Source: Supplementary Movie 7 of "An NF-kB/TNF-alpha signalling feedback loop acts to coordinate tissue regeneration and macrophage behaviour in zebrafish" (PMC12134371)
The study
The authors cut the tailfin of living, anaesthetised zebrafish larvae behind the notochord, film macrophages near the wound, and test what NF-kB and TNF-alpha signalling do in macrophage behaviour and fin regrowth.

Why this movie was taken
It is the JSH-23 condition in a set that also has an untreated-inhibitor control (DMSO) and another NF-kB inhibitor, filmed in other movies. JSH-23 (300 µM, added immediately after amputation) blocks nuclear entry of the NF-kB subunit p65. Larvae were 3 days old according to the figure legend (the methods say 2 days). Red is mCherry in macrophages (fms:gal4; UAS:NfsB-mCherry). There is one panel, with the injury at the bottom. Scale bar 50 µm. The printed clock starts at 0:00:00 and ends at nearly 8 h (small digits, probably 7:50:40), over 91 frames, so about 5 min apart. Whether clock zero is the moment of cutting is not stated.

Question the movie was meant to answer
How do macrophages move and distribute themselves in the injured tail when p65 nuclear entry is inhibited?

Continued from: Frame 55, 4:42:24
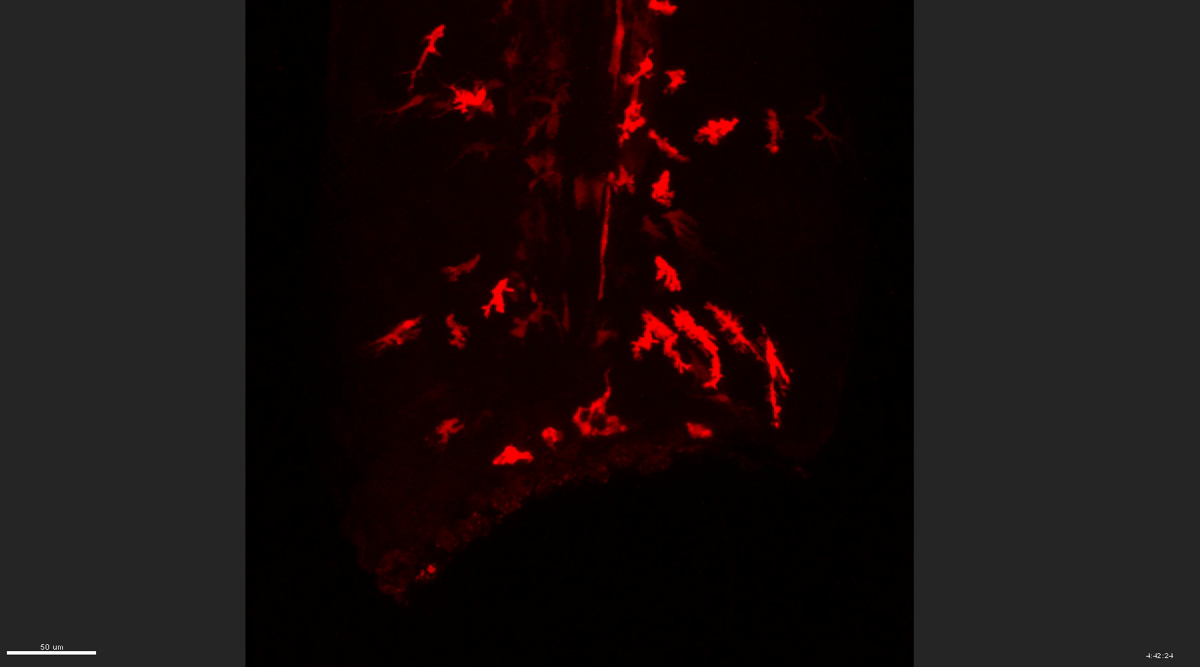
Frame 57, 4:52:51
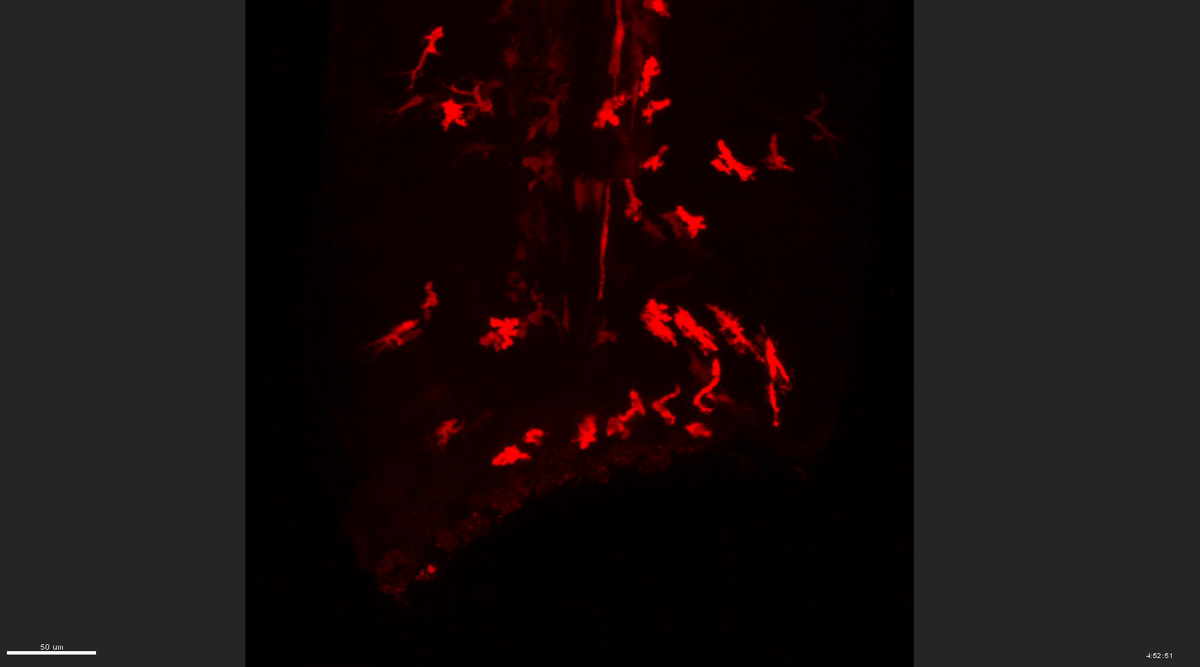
Macrophages are leaving the branched fold cells almost together, which confirms that the wound-ward strands I described there were largely separate arrivals slipping through. Two detach first and crawl about 30-35 µm toward the cut in 10 minutes. A third follows as a thin, curved body, and the fold cells are left in their original rows. Another macrophage from the trunk flank then moves onto the innermost fold cell. The site therefore behaves like a relay point, where cells pause, elongate and repolarise.

The thin process on the earlier traveller is gone, which fits tail retraction, and the group it joined separates. The nearest cells now form a loose row parallel to the margin, probably held by a local cue or tissue boundary, with none closing the gap.

On the opposite flank, one macrophage briefly stretches against a neighbour, then compacts about 20 µm wound-ward. Under JSH-23, polarisation and traction remain effective; the persistent stand-off cannot be attributed to it without DMSO.

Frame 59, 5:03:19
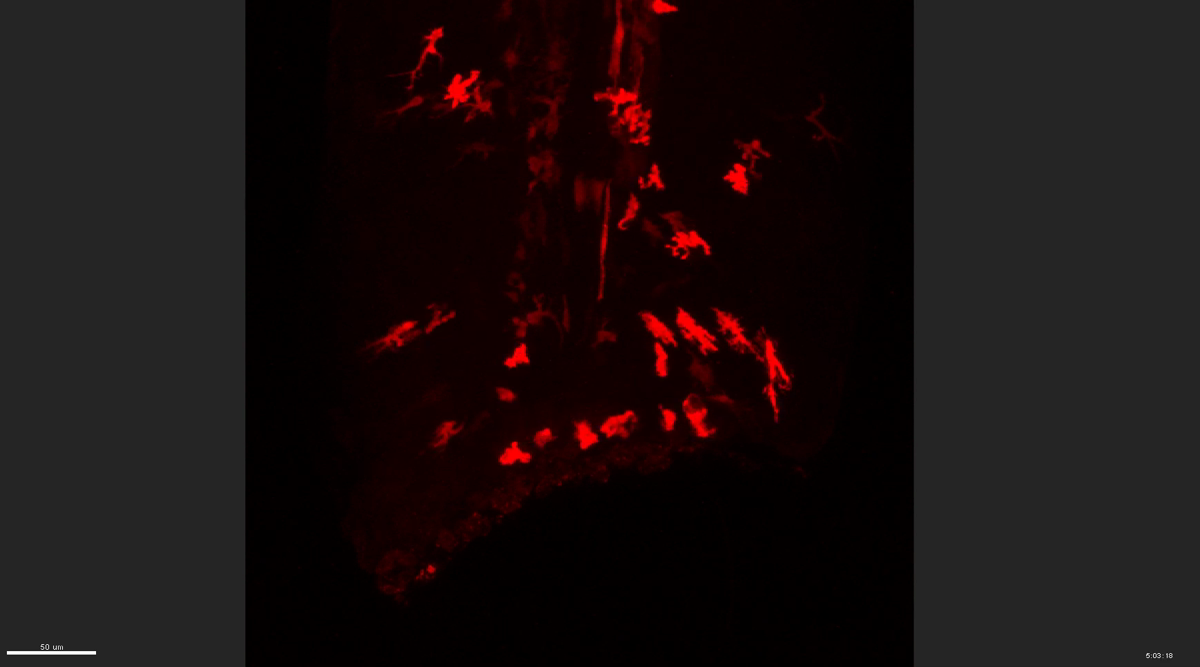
Macrophages continue to pass through the relay at the branched fold cells. The arrival on the innermost one slips off its wound-facing end, leaving a slimmer fold cell in place and a separate compact body about 20 µm closer to the cut. The three that left earlier have finished their run. Their thin, curved bodies shorten and thicken as they join the row behind the margin, probably as the rear contracts and polarity is lost. Some now touch or overlap there, so counts are uncertain.

On the opposite flank, the compact cell near the trunk tip stretches wound-ward, then resolves into two bodies, the leading one advancing about 35 µm. Two overlapping macrophages separating is likeliest, given the earlier contact, but division or shedding is possible.

Up the trunk, three macrophages gather into one dense cluster while those ahead advance only 10-15 µm, and one on the other flank backs away about 15 µm. Under JSH-23, supply thus remains pulsed, and the row still stops short of the edge.

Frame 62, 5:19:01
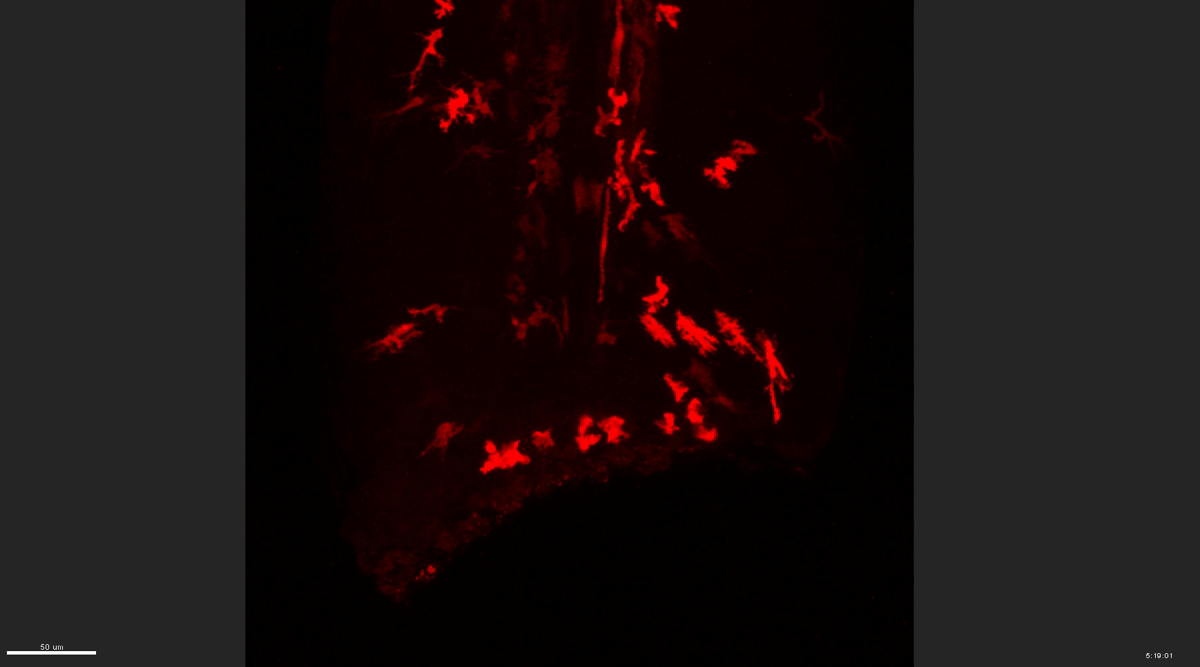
Macrophages on the opposite flank complete the run from trunk tip to the group behind the cut, following one another under JSH-23. The small, dim body I described as possibly separating from another cell disappears as the macrophage nearest the cut shows a process pointing back toward it. Its arrival and merging out of view is likeliest, but uptake of a shed fragment is possible. The brighter cell then takes the same course, covering about 50 µm at roughly 3-4.5 µm/min before joining the same spot, where they form one broad mass. Apposition or overlap is likelier than fusion.

On the other flank, the dense trunk cluster loosens into a chain, while the cells ahead barely gain ground; one advances and backs up again. Another macrophage travels about 30 µm and stops against the innermost fold cell, reusing the relay. The last cell to leave it slows beside the row.

Pausing and release therefore still pace the supply, and the row remains short of the edge.

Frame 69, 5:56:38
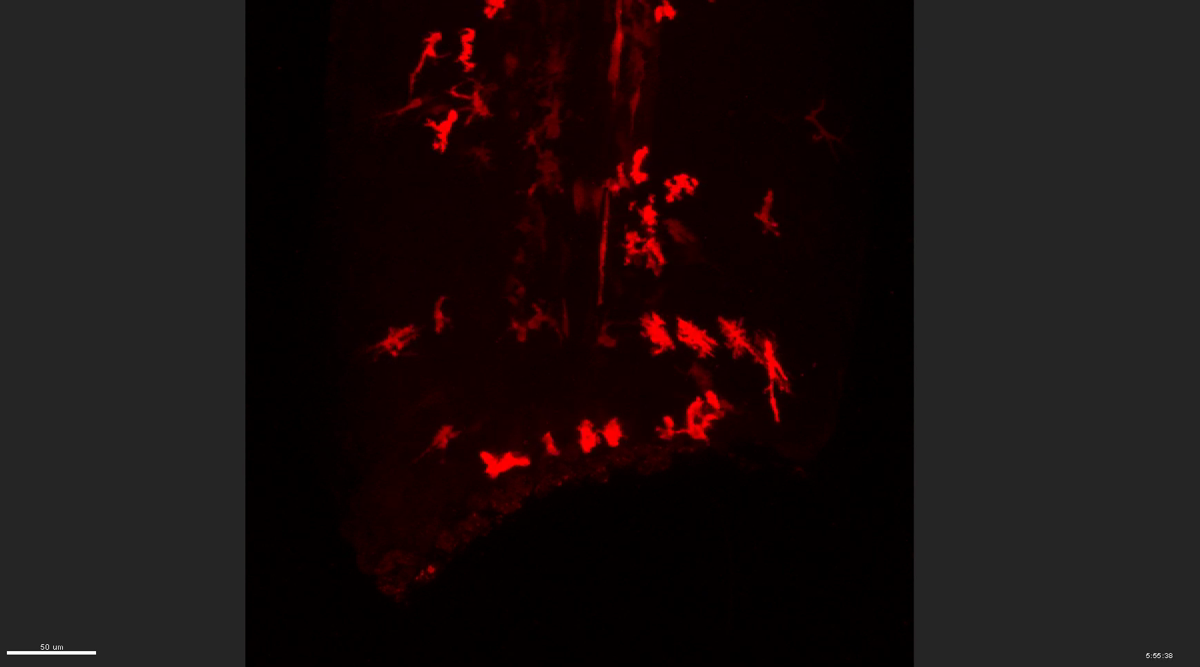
Macrophages are still being supplied along the trunk flank under JSH-23, but forward traffic has slowed. Over nearly 38 minutes the leading cells of the chain gain only about 20 µm toward the wound despite constant reshaping, so much of their protrusion is going into probing or jostling rather than travel. Farther out, a bright macrophage separates from a dimmer neighbour and they diverge: the bright one turns about 25 µm toward the trunk, while the dim one goes roughly 40 µm outward and wound-ward. Guidance there is probably weak or conflicting.

The arrival at the innermost fold cell slides onto it, trailing a thin, hooked process that then retracts. No separate body emerges, so the macrophage may have paused at the relay, though departure out of focus is possible. The last cell to leave this site moves sideways into the row and merges visually with it.

On the opposite flank, one macrophage frees itself from dimmer branched cells and others enter behind. The row remains anchored short of the cut.

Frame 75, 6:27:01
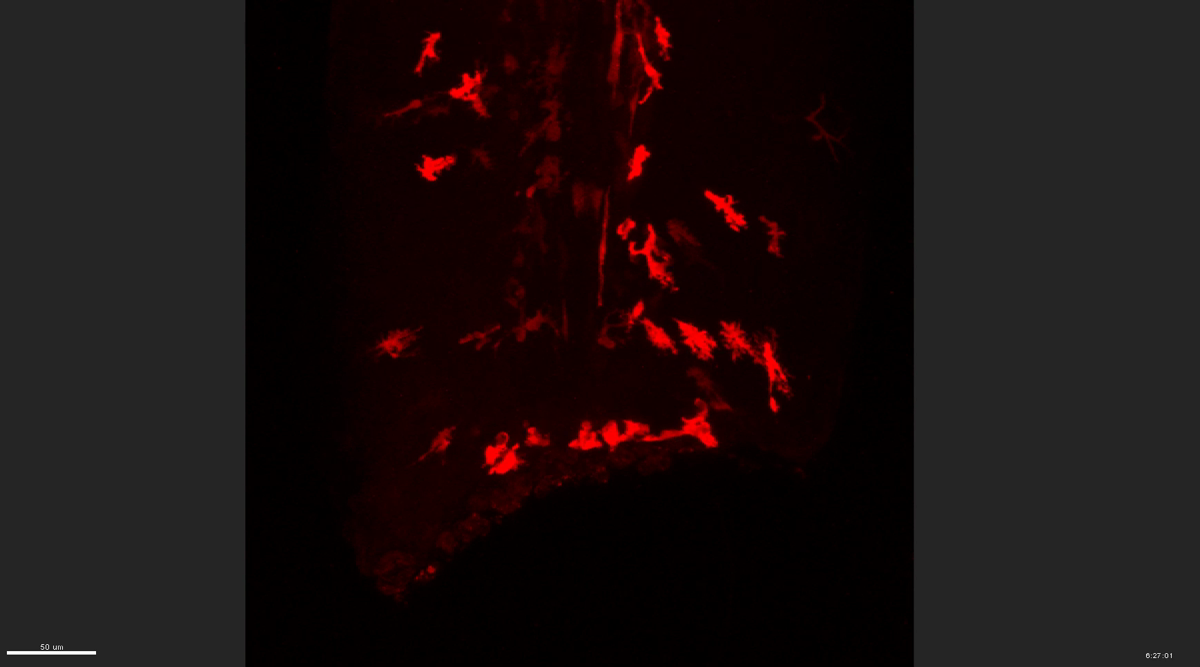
Macrophages resume passing through the relay at the innermost branched fold cell, so the traffic slowdown I described earlier was another pause. The arrival I thought might have stopped there reappears: a body stretches off the fold cell's wound-facing end, detaches, and joins the nearest end of the row within about 10-15 minutes. As it clears, the chain's leading macrophage breaks away as a thin body, covers some 30 µm, then halts and compacts against the same fold cell. That sequence suggests release frees a space, or that both cells answer a shared cue; one example cannot separate these.

Within the row, macrophages extend sideways, and a long process nearly bridges the gap between its outer cells, making an almost continuous band parallel to the cut. They are probably probing neighbours along a boundary; contact need not mean adhesion or fusion.

Farther out, the bright macrophage that had turned trunkward reverses and moves about 28 µm outward and wound-ward. On the opposite flank one advances about 20 µm and then stalls, while a dim cell moves toward the trunk tip, so dimness does not mean sessile. Under JSH-23, recruitment and repolarisation persist.

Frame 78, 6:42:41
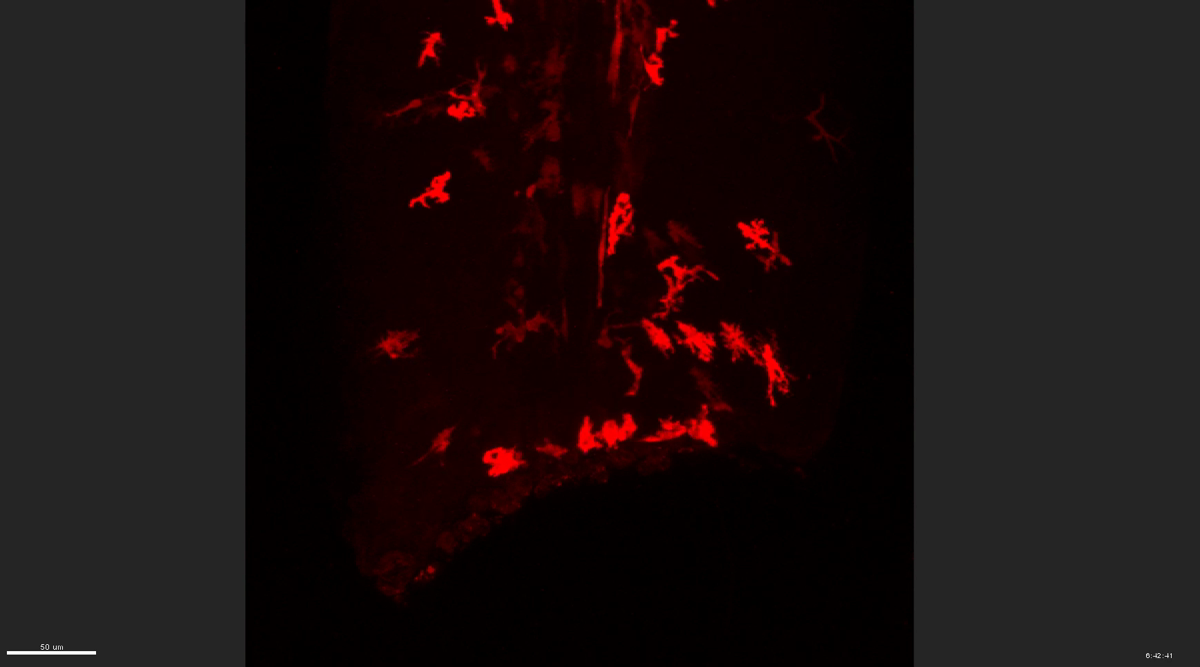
Macrophages again use the route around the innermost branched fold cell. The one that halted there slips past its trunk side within about 5 minutes, then stretches wound-ward as a thin, bent body, covering some 30 µm in 15 minutes. The fold cell keeps its place, so the halt was again a brief pause before repolarising.

Behind it, a trunk-flank macrophage advances about 35 µm, mostly in the first 10 minutes, and meets a small compact body, leaving one elongated, perforated outline. Overlap is likeliest, though uptake of a fragment is possible. The mass ahead of it shows a thin arm reaching outward, either a process or part of a second, overlapping macrophage, while the bright outer cell moves about 20 µm onto its dim branched neighbour. On the opposite flank, macrophages keep entering or creeping wound-ward.

In the row, the bridging process draws back from the central cells, so that near-continuous band was transient contact, favouring probing over stable adhesion. One row cell rounds up around a dark space, perhaps a vacuole or a fold. Under JSH-23, motility persists, but the row still stops short of the cut.

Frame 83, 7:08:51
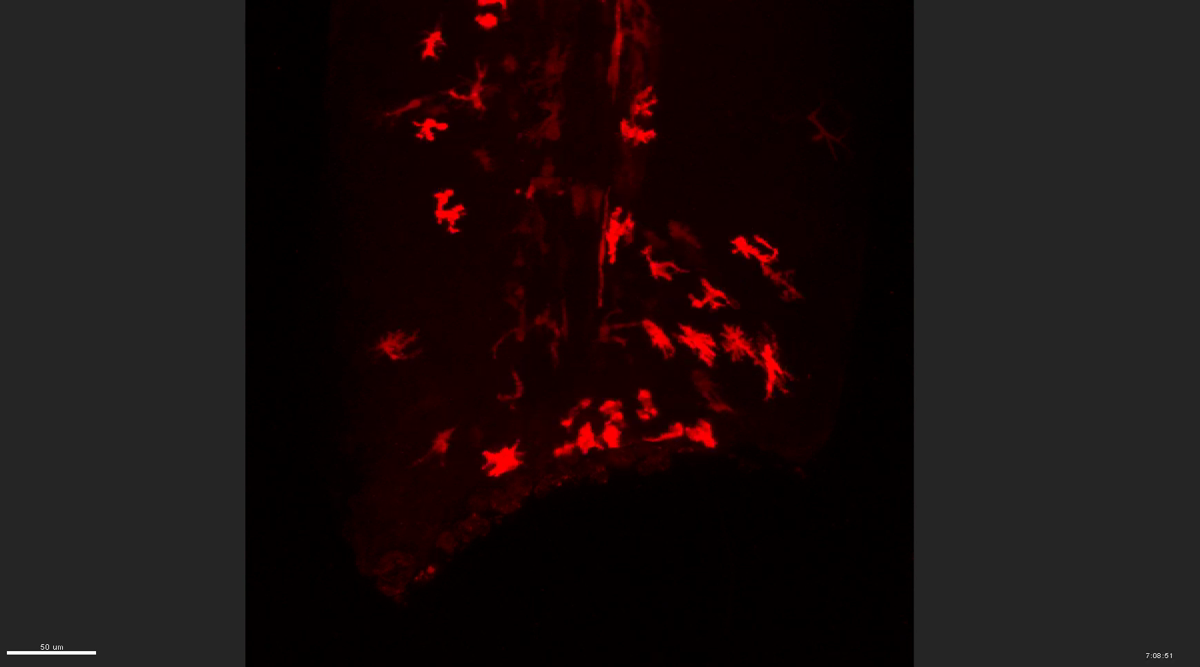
Macrophages are now stacking behind the row near the cut, so under JSH-23 cells still arrive but do not press closer to the margin. The thin traveller reaches the row within about 5 minutes and turns broadside. The continuous mass then loosens into compact bodies, several forming a second tier on the trunk side. Late arrivals and displaced row cells probably both contribute. The row cell with the dark space is now star-shaped without it, favouring a transient fold over a lasting vacuole.

At the trunk tip on the opposite flank, a dim branched cell extends wound-ward, and a thin, hooked body separates about 20-25 µm ahead, probably a macrophage that had overlapped it.

On the busier flank, the mass with the outward arm resolves into two macrophages, one advancing about 12 µm while its neighbour retreats 15-20 µm from the innermost fold cell. Farther up the trunk, one advances about 35 µm and pauses, and its follower catches up. The stand-off cannot be assigned to p65 inhibition from this movie alone.

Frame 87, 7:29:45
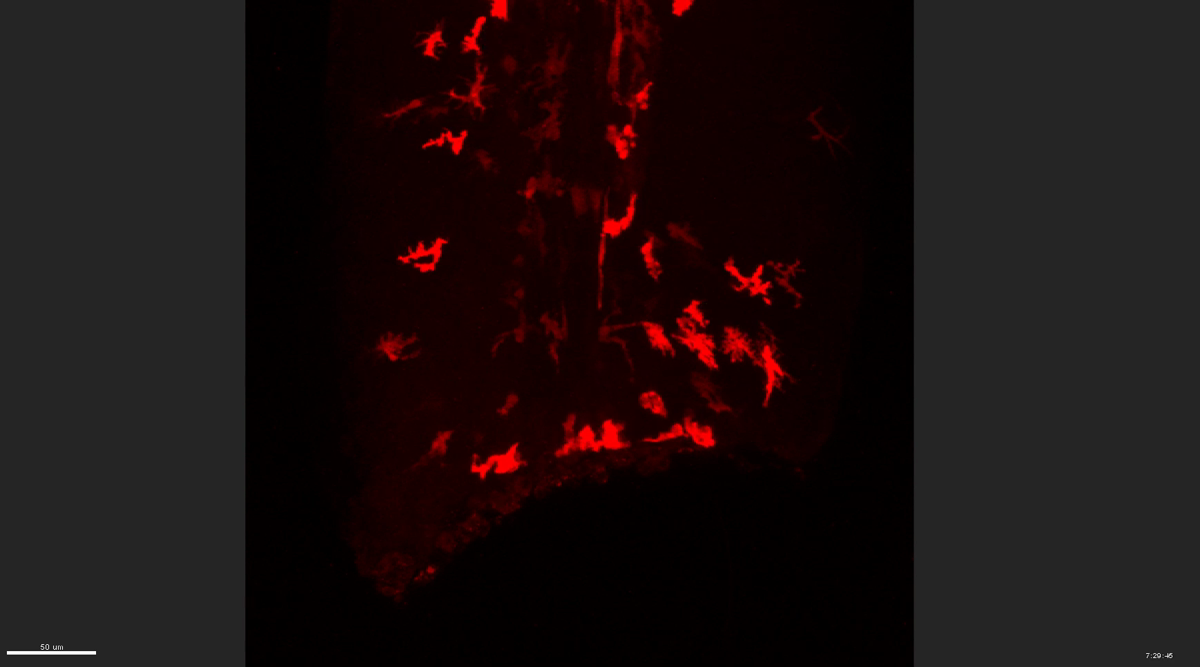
Macrophages in the second tier are closing up onto the row near the cut, so that stacking was at least partly transient. Within the first 5-10 minutes most of its central bodies stretch down and merge visually with the row, which itself does not advance. One cell beside them reaches into the row twice, drawing back each time, then rounds up around small dark pockets. It is probably probing crowded neighbours rather than attaching; the pockets could be vacuoles or folds.

Near the fold cells, two macrophages extend long, thin arms toward each other for about 10 minutes and retract them. The one nearer the wound then moves about 15 µm onto the second fold cell, another relay stop.

On the opposite flank, one macrophage travels about 28 µm outward and wound-ward, and bright cells enter from up the trunk on both flanks. The hooked body at the trunk tip shrinks to a dim remnant, so a fragment or a cell leaving focus is now also plausible. Under JSH-23, supply and probing persist.

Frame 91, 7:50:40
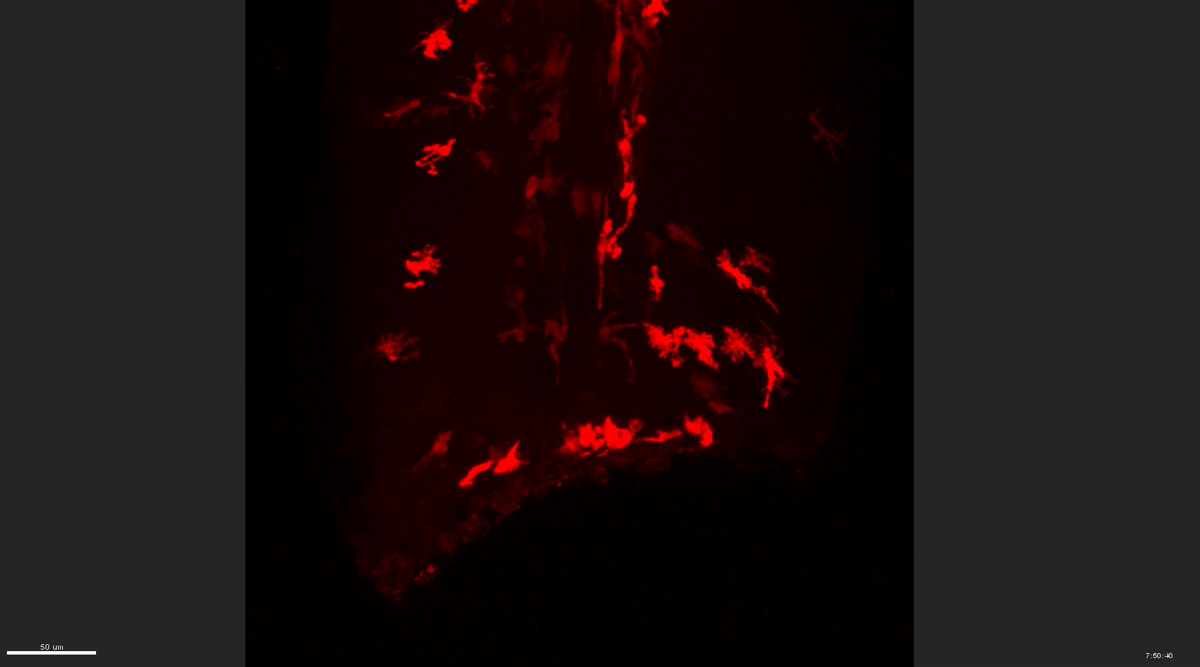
The last macrophage of the second tier now joins the row, so under JSH-23 cells are still being added at the film's end. The one with dark pockets stretches wound-ward, briefly trailing a long, thin tail, then travels 20-25 µm and merges visually with the central mass within about 20 minutes. Its earlier reaching was probably part of repolarising, and its pockets were transient.

At the relay, the new arrival reaches from the second fold cell toward the innermost and fills the gap between them. Along the trunk flank, a curved body resolves into two, probably touching macrophages, and followers close up into a nearly continuous chain whose front gains only about 12 µm. Cells on the opposite flank mostly reshape.

The row spreads sideways, its end cell stretching toward the longer flap, but does not advance: its front stays about 10-20 µm from the margin, against a rim of dim, rounded cells that are probably wound epidermis. Since about 1:03 the resident cells and trunk tip have slid some 10-20 µm toward this fixed margin, so part of the row's closer position may be carriage by tissue rather than crawling. Macrophages stay motile and gather behind the cut, and the margin shows no regrowth yet.

